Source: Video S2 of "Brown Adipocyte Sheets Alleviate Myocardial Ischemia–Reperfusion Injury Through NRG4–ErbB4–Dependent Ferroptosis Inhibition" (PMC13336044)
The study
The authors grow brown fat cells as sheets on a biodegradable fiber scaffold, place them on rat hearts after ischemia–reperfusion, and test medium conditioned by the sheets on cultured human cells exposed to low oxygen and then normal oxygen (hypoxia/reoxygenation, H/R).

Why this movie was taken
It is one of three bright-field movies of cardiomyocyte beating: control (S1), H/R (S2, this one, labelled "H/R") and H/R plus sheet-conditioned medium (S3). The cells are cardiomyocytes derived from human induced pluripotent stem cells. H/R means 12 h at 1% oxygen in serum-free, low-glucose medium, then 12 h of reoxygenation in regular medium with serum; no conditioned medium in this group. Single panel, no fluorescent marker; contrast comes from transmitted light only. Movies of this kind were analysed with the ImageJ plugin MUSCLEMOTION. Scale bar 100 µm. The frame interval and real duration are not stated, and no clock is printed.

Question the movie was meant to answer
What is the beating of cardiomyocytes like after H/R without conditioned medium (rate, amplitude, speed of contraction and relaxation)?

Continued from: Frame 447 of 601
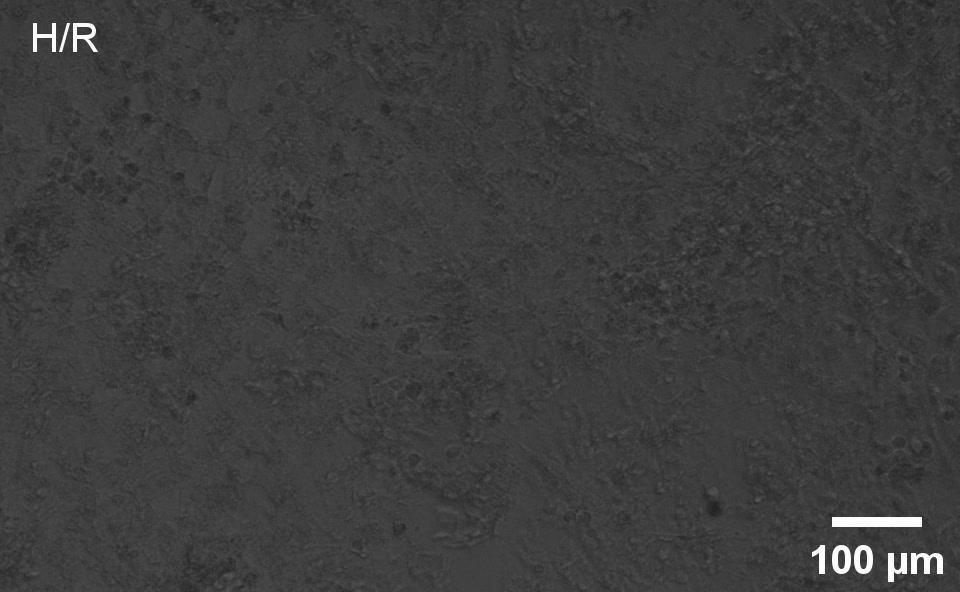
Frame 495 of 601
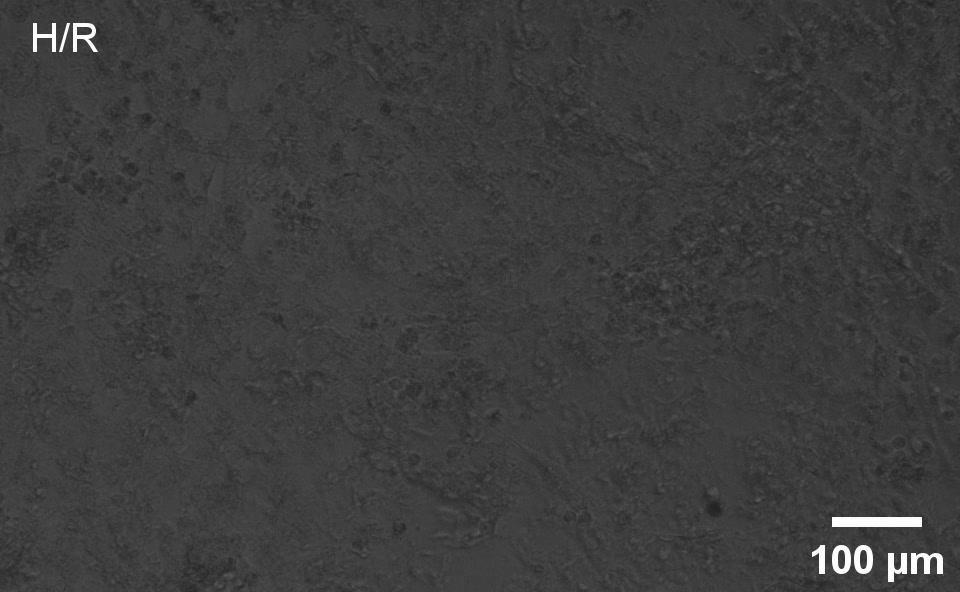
The central cardiomyocytes peak at about frame 449 to 451 and relax by about frame 469, so the texture change in the middle of the layer at frame 447 was indeed a beat. They shorten by about 2 µm again and return to their earlier resting position, with no sign of a lasting local contracture.

The layer then rests until about frame 493, when the cells at the margin take the first small step of their sixth beat. The centre makes no movement with it.

Four central beats of almost equal size, at unequal intervals, suggest that each firing still releases enough calcium for the same shortening. The weakness of this culture seems to lie less in fading beats than in how few cells take part and how loosely their timing is held. Calcium imaging would be needed to confirm that release is equally constant.

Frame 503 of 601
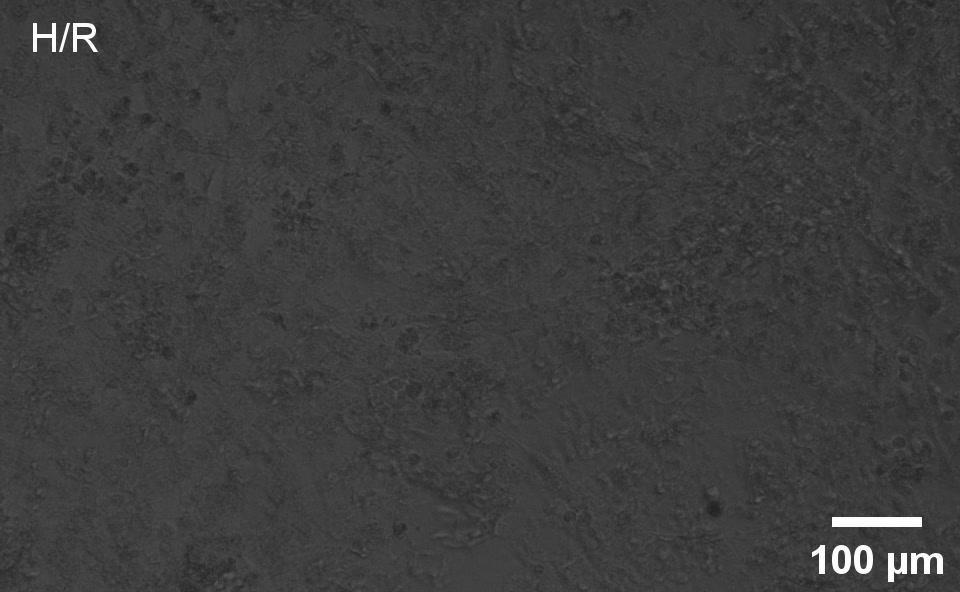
The cardiomyocytes at the margin are in the rising phase of their sixth beat: they move from about one eighth of full shortening at frame 495 to about three fifths at frame 503. The strands there slide toward the same point at or just beyond the margin as in earlier beats, so the same cells probably pull each time.

The central group stays relaxed, although its last beat ended some 30 frames ago and it might therefore be expected to have recovered its excitability. If gap junctions joined the groups well, excitation from the margin should now trigger the centre. Its silence points to a conduction break, or to excitation that arrives too weak to reach threshold, more than to simple refractoriness.

The cells on the side away from the dense patch do not move.

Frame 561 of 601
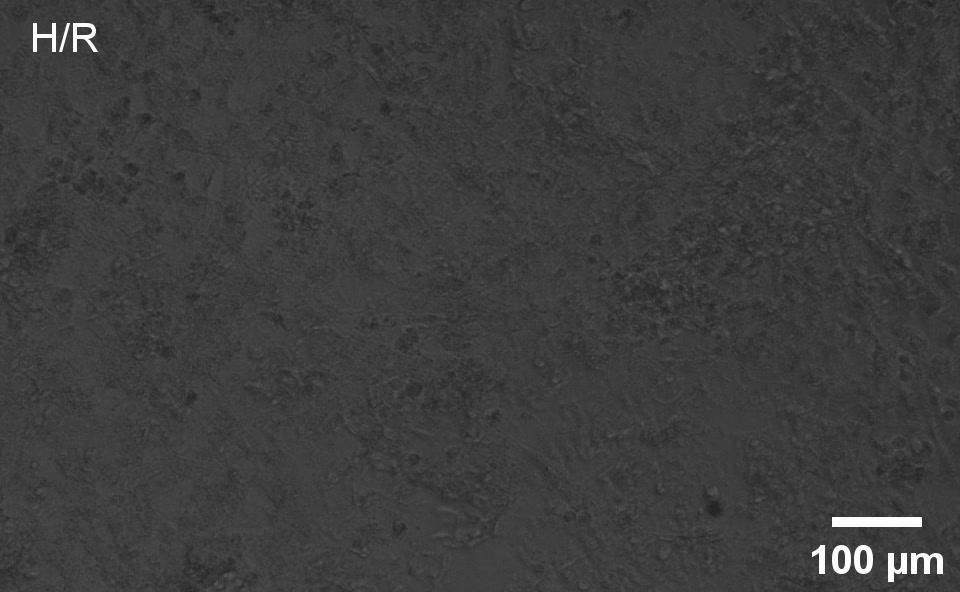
The margin group reaches its sixth peak at about frame 513 to 517, relaxes by about frame 537, and then the whole layer rests to frame 561. The margin cells have now beaten six times where the central cells have beaten four times. The margin interval, about 94 frames on average, varies less than the centre's, which has ranged from 122 to 145.

The central cardiomyocytes remain at rest throughout and are not drawn together at frame 561, so no central beat accompanies that moment. More than 125 frames have passed since their last beat began, which is within the range of their own earlier waits.

The cells stay attached and return to nearly the same resting positions after every beat. Pacemaking is therefore slow in the centre, but nothing suggests that it is failing further or that the cells are entering contracture.

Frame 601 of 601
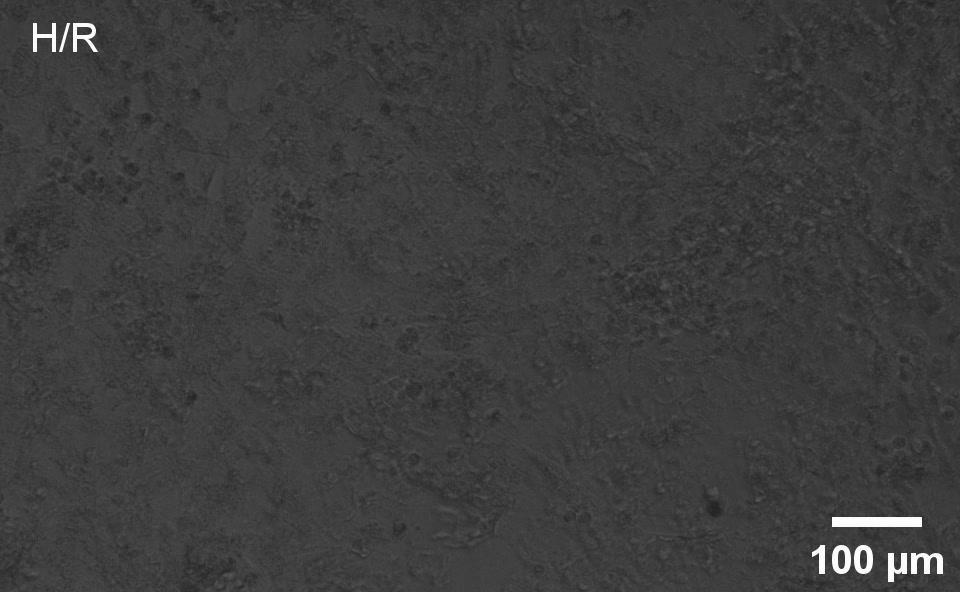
The central cardiomyocytes make their fifth beat: they start to shorten at about frame 566, peak near frame 583 to 585 and are almost fully relaxed at frame 601. The group at the margin begins a seventh beat at about frame 588 and ends the movie close to full shortening. The last frame thus catches the two groups in opposite states, the centre relaxed and the margin contracted.

Across the movie the centre beats about every 136 frames and the margin about every 94, without a constant lag. The central beats keep nearly the same size, 2.0 to 2.2 µm, and relax as fast as they shorten. The cells that still work therefore release and clear enough calcium for repeatable contractions, but they are few, their movement is small, and the two groups are not joined.

The layer stays attached, with no lasting shortening. Lost gap-junction coupling after H/R, dead or non-contracting cells between the groups, and a patchy culture from the start remain possible causes; voltage or calcium imaging across the dense patch would distinguish failed conduction from failed shortening.

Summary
Human iPSC-derived cardiomyocytes normally fire spontaneously. L-type calcium channels trigger sarcoplasmic reticulum calcium release, myosin shortens the sarcomeres, and SERCA and the sodium–calcium exchanger clear the calcium so the cells relax. Gap junctions let a connected layer beat together. In other work, hypoxia and reoxygenation disturb this chain through ATP loss, oxygen radicals and calcium overload.

Here the layer stays attached and beats weakly in two separate places. Cells in the flatter middle contract five times, peaking near frames 42, 186, 309, 450 and 584, and move about 2 µm. Cells at the margin, beyond a large dense patch, contract on their own rhythm, peaking near frames 46, 140, 240, 332, 419 and 515, with a seventh beat near its peak at frame 601. The dense patch between them is mostly dragged, and the area on the other side, with many dark rounded bodies, does not measurably move. Every beat relaxes fully, with no contracture or detachment.

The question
After H/R the cells still beat, but slowly, weakly and without a common rhythm. The centre beats about every 136 frames (122 to 145) and the margin about every 94, against 86 in the control movie and 107 with conditioned medium. The most mobile 4% of the field moves about 1.7 µm at peak, against 4.5 µm in control and 3.1 µm with conditioned medium; about 5%, 56% and 36% of the field move more than 1.1 µm. Peak contraction and relaxation speeds are both about 0.13 µm per frame, against 0.48 and 0.31 in control and 0.25 and 0.19 with conditioned medium. Relative to its smaller size, contraction is slower than control but relaxation is not, and the beat is not prolonged (24 to 26 frames at half height, against 28 to 30). These comparisons assume equal frame intervals, which are not stated, and use one field per group, so they cannot prove that H/R caused the difference. Beats per minute cannot be given.

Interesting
First, the two groups are not coupled. Margin beats begin at changing times relative to central beats, while all moving areas of the control share one period. Confidence is high in the two rhythms and low in the cause: connexin43 redistribution after ischaemia–reperfusion [PMC7563275], a barrier of dead or non-contracting cells, or a patchy culture. Voltage mapping with connexin43 and troponin staining would test this. A whole-field motion trace shows mainly the five central beats and would hide the faster margin rhythm.

Second, central beats keep nearly the same size, 2.0 to 2.2 µm, although their intervals vary. Surviving cells probably release enough calcium each time, so the deficit lies more in how many cells contract and how they are timed than in fading force. Confidence is moderate; pacing with calcium imaging would test it.

Third, regions with dense patches or dark bodies move passively or not at all. Injured cells may load the working ones and block conduction, or debris may simply collect there. Confidence is low. Viability and troponin staining, with matched controls, would distinguish these.

